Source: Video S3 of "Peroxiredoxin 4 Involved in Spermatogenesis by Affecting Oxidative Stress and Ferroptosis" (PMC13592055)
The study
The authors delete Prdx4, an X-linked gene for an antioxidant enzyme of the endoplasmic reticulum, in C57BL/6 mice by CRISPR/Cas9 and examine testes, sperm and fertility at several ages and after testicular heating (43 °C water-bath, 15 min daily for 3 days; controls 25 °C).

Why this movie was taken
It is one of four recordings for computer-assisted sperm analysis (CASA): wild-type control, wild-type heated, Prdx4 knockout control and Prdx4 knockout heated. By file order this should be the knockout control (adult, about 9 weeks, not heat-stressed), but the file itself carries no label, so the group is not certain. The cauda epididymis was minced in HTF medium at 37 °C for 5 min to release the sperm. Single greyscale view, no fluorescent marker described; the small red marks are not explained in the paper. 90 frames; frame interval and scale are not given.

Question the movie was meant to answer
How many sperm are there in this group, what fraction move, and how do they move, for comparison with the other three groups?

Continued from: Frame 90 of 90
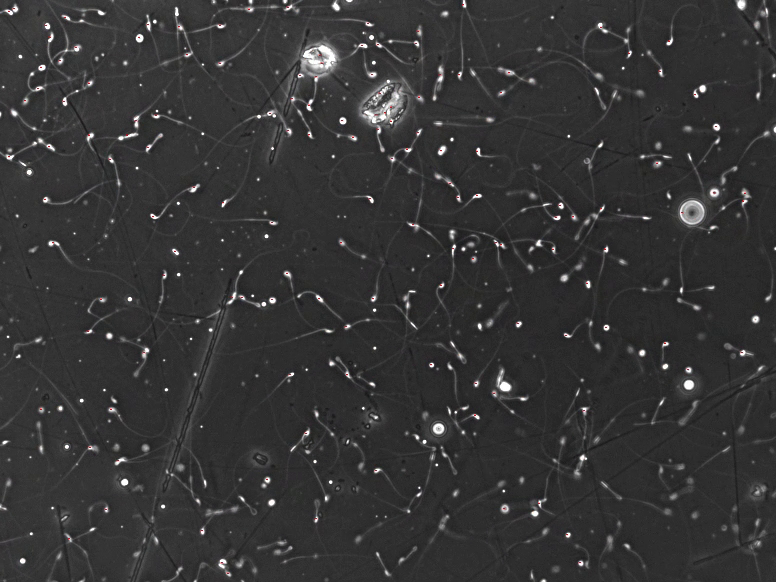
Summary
These sperm swim when axonemal dyneins, fuelled by ATP, bend the tail first one way and then the other, and the bends travel away from the head. Times are in frames because the interval is unknown.

From frames 1–23 the population is already mixed: some cells advance, some bend with little travel, and many stay still. By frame 31 one sperm below the debris has completed about one beat in eight frames and gained ground. In frames 36–42 its neighbour carries a bend tailward while a new one forms behind the head. By frame 59 the isolated swimmer beside the long scratch completes roughly one beat in about six frames; it nearly stalls by frame 69, then advances again by frames 76–90, so that stall was probably a phase of its beat. The hairpin sperm opens and closes repeatedly, nearly straightens between frames 69 and 76, and still travels fold first, ending as far from its start as the central swimmer does. Active cells show no obvious slowing through frame 90, while the straight-tailed pair beside the debris never beats.

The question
Partly answered. Sperm are abundant in every frame, probably well over a hundred in view, but concentration needs the chamber depth and scale. In a rough count of about 55 sperm in the central region, around half moved their heads between frames 45 and 50; overlap and depth make this approximate, and moving is not the same as progressing. Movement ranges from progressive (frames 18, 42, 69, 83) through swinging about a fixed point (the star-like cluster, 1–90) to none. Several cells repeat their beat every six to nine frames. At 60 frames per second, which is only a guess, that would be about 7–10 beats per second, near the 8.7 measured for mouse sperm in bicarbonate medium [PMC4354980]. The detection marks, if they are software detections, include round bodies and debris and miss some sperm, so counts could be biased.

The other three recordings, taken in file order as wild-type control, wild-type heated and knockout heated, give a first comparison. This field has more sperm-sized bright spots per frame (about 510) than those (about 270, 235 and 165), though spots include round bodies and midpieces. Similar numbers of spots travel here and in the presumed wild-type control (59 and 54 over the middle twenty frames), with fewer in the heated fields (31 and 9). If the order is right, unheated knockout sperm do not lack number or movement here. One field per group cannot test a difference. In other work, mice lacking both forms of PRDX4 were fertile, and their sperm fertilised normally in vitro [PMC7577974].

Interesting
1. One sperm refolds at the same site many times (clearest in frames 69–76) yet travels as far as an ordinary swimmer. The tail beyond the fold probably supplies the thrust. The hinge could be a flexible weak point or strong local bending; if this is the knockout, altered disulfide cross-linking of tail proteins is a speculative cause. I am confident of the refolding and the travel, not the cause. Count such cells blind across genotypes, excluding crossing sperm, then test osmolarity, tail ultrastructure and thiol labelling.

2. Completely still sperm lie beside vigorous ones (frames 1–90). They may be dead, energy-depleted or stuck. The contrast is clear, the cause open. Use viability and mitochondrial dyes, non-stick chambers, and ATP with cAMP on demembranated sperm.

3. Some round bodies creep steadily, including the large ringed one below the centre (frames 1–90), while others stay fixed and one by the scratch shifts the opposite way. The ringed body goes only about a fifth as far as the central swimmer, so weak flow or stirring by sperm cannot explain the swimming. I am fairly sure of the drift. Add tracer beads with active and immobilised sperm, and subtract drift from CASA tracks.

